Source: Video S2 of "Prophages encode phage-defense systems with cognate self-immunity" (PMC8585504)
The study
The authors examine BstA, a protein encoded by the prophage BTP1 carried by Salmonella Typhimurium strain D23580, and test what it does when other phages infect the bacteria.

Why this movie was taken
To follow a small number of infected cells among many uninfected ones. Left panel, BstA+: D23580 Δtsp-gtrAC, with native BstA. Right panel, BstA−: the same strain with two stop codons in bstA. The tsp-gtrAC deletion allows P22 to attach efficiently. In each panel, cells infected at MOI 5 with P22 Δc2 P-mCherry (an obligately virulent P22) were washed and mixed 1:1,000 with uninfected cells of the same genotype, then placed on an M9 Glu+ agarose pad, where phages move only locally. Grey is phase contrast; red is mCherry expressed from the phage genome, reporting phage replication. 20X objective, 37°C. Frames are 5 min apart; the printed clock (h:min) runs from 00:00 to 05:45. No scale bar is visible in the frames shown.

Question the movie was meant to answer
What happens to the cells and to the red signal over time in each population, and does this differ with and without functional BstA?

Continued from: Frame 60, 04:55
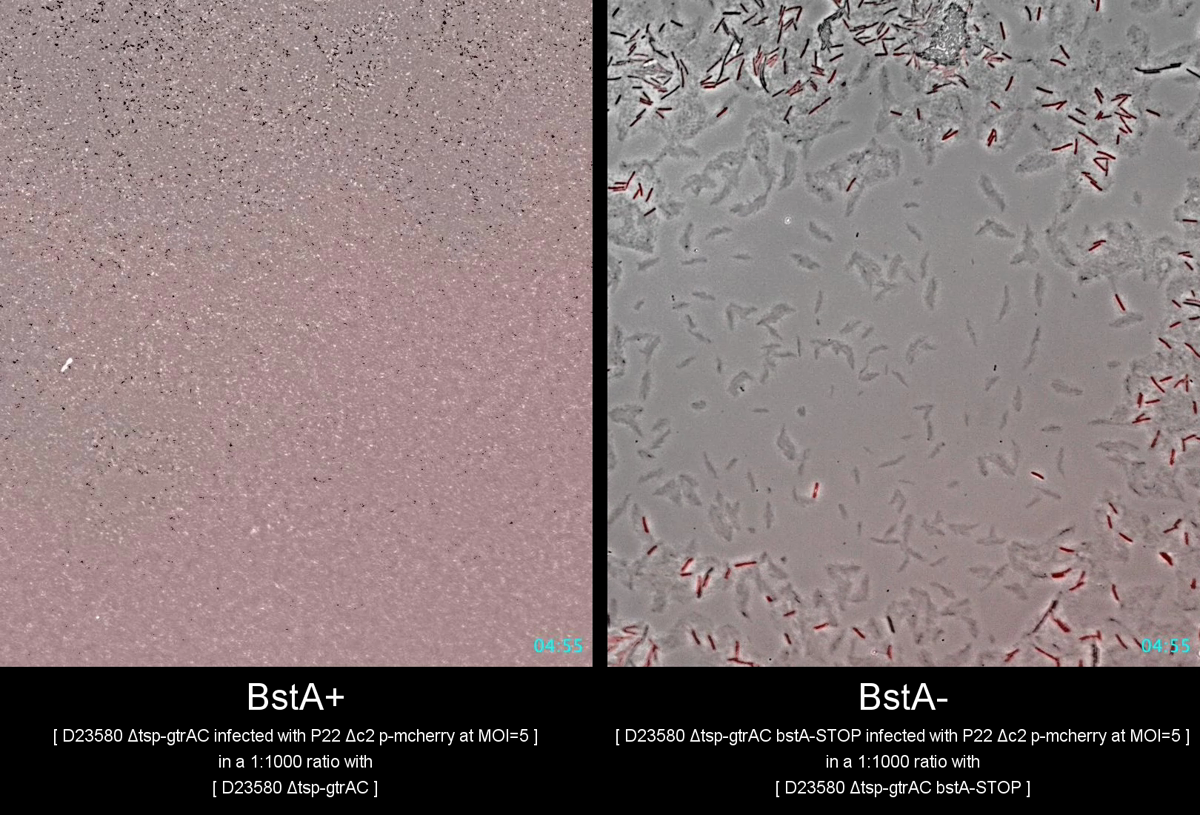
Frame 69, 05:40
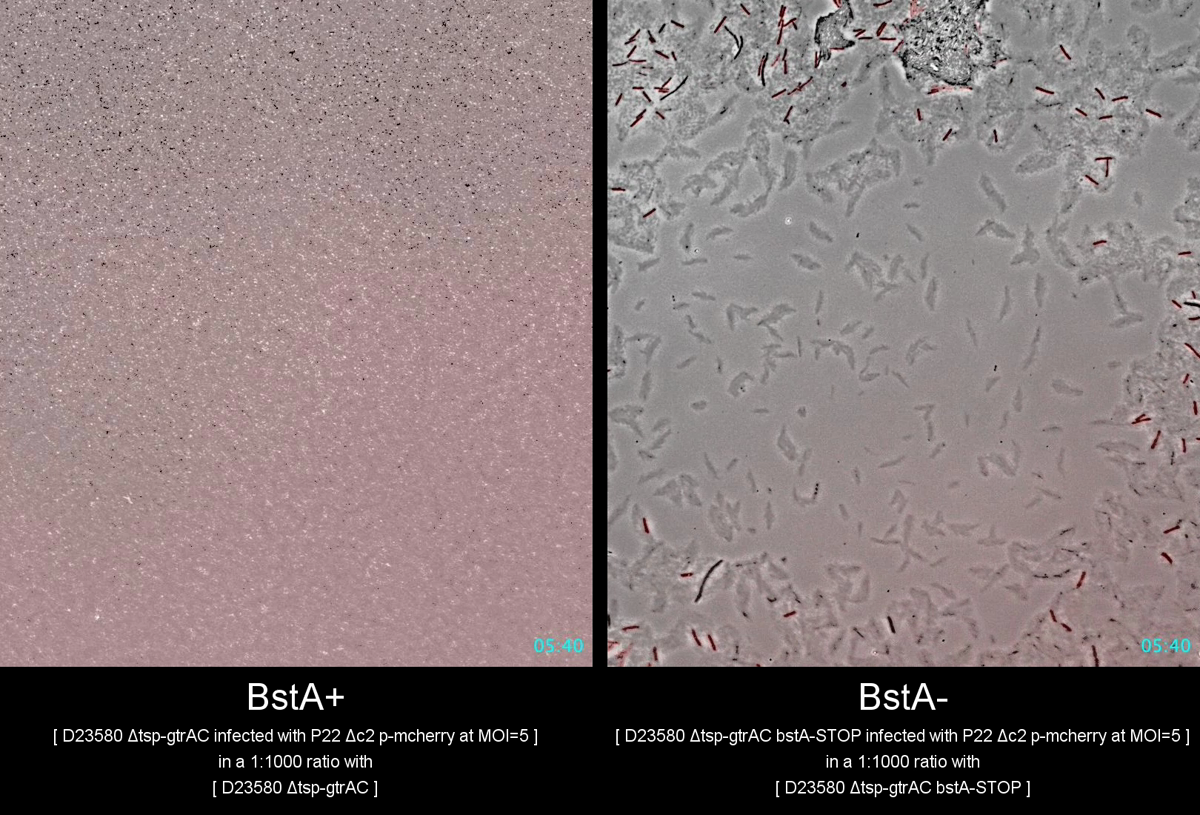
The BstA− epidemic is running out of hosts. Most mCherry-positive rods remaining along the upper-right, right and lower rims lyse one by one, leaving ghosts and debris. The upper-right group falls from about twenty rods to a handful, mostly by 05:25. The last isolated positive rod inside the cleared area keeps a dim signal to 05:30, then loses it by 05:35 and leaves a granular remnant. It had stayed mCherry-positive since at least 03:05, so its envelope probably held until a final rupture and lysis in this cell was very late rather than absent. The upper-right filament I thought might be resistant also disappears after 05:20.

The rough-textured colony at the upper edge, however, roughly doubles its footprint as its neighbours die, with little internal mCherry, and a second, smaller compact patch beside it grows too. They may contain phage-resistant cells, perhaps with altered O-antigen, though chance escape is possible. A dark filament at the lower rim also shows little signal and lengthens without dividing, so it is still alive and growing.

The BstA+ lawn stays continuous, with no plaque. The contrast supports BstA protecting the population, but these fields alone cannot show how.

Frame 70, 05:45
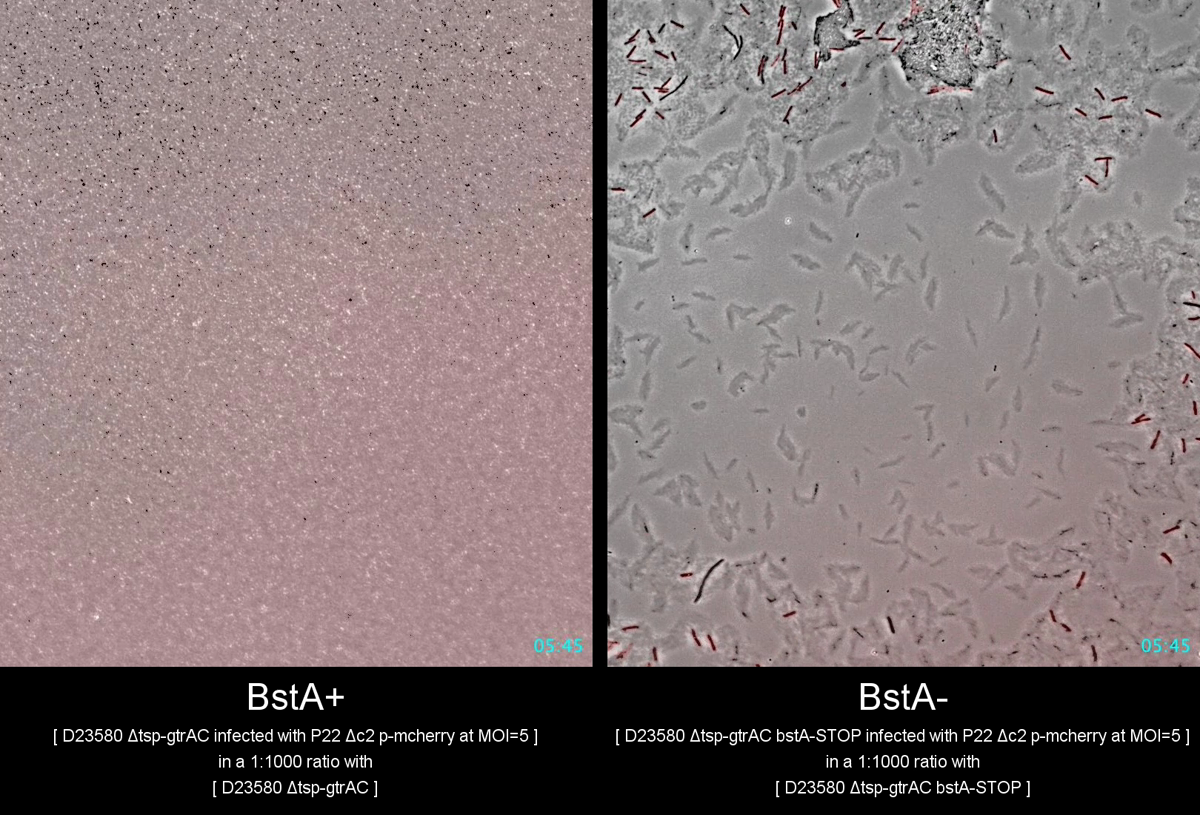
P22 is still killing the last infected hosts in the BstA− population, now only a few per five minutes. An isolated mCherry-positive rod near the lower-left edge of the plaque loses its signal and collapses to a small granular remnant inside a pale ghost. A few positive rods among the upper and right-hand debris also vanish. Soluble mCherry should escape once the envelope ruptures, so abrupt loss of signal and phase density fits lysis better than bleaching. The cleared centre has no regrowth, while many rods at the upper left remain intact and mCherry-positive, so the epidemic ends the movie unfinished. The rough upper colony, the smaller compact patch beside it and the dark lower-rim filament also survive; resistance remains a guess.

The BstA+ population stays a confluent lawn without a plaque or cell-confined mCherry. This is what BstA protection predicts. The only early BstA+ lysis left no plaque, so it fits an infected cell that died without passing on infectious phage, but nothing in the movie confirms that the cell was infected.

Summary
P22 binds O-antigen, replicates, lyses its host and spreads to nearby cells by local diffusion. Both populations begin by dividing into small packets and microcolonies. One cell lyses early in each field without mCherry and without having grown: by 00:20 in BstA−, by 00:25 in BstA+.

In the BstA− population, at least four neighbours of that first cell lyse between 01:00 and 01:10. mCherry becomes detectable around 01:10 in nearby rods, which lyse mostly by 01:40. By 02:40 successive infections have opened a plaque around the first ghost. By 03:25 ghosts fill its centre and the surrounding dense colonies break into separate rods. By 04:55 mCherry marks many rim survivors, which then drop out gradually. At 05:45 the centre has no regrowth, some positive rods remain, and a rough colony has expanded. Many cells lysed with little visible mCherry, so the reporter undercounts infection.

In the BstA+ population, the neighbours of the lysed rod kept dividing. Microcolonies had fused into a connected lawn by 03:25, closed their gaps by about 04:30 and probably buckled into multiple layers. No plaque or cell-confined mCherry appeared.

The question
The movie answers this largely at population level. Without functional BstA, infection spreads from one lysed cell and destroys most of the field (01:00 to 05:45). With BstA, cells grow to a confluent lawn without detectable phage expression or an epidemic. Diffuse signal there is not confined to cells, so I do not count it.

The BstA− founder is probably the cell that lysed by 00:20, because the killing starts around it after one plausible infection cycle. The BstA+ rod that lysed by 00:25 is the matching candidate, and no spread followed. This suggests that BstA does not rescue the infected cell but stops it passing on phage. The companion high-MOI movie supports this: most cells of both strains lyse, beginning roughly 35 to 50 minutes in. The BstA+ founder is not confirmed, crowding could hide later isolated lysis, and one field per strain, with a denser BstA− start, also limits inference. The molecular mechanism is not shown.

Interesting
1. The two early lyses look alike but have opposite consequences: neighbours die within 50 minutes in BstA−, none in BstA+. An abortive infection explains this best. Spontaneous BTP1 induction, estimated at about 0.2% of cells (PMC5322425), could instead explain the BstA+ lysis. Confidence is moderate. Marking founders with a second fluorophore, adding uninfected controls and assaying infective centres would separate these.

2. BstA− lysis timing varies widely: some cells vanish soon after becoming positive, sisters side by side lyse 50 minutes apart, and one rod stays positive until 05:30. Slower growth, delayed lysis from superinfection or defective lysis could explain this. I am confident of the variation, not its cause. Single-cell tracking with a faster-maturing reporter, varied MOI and controlled nutrients would test it.

3. A rough upper colony and a smaller patch beside it expand between 04:55 and 05:45 while their neighbours die, and a dark filament at the lower rim lengthens without dividing. They could be resistant, perhaps through altered O-antigen, or delayed or chance escapees. Confidence in resistance is low. Recovering the cells, rechallenging them with P22, sequencing them and profiling their LPS would decide.

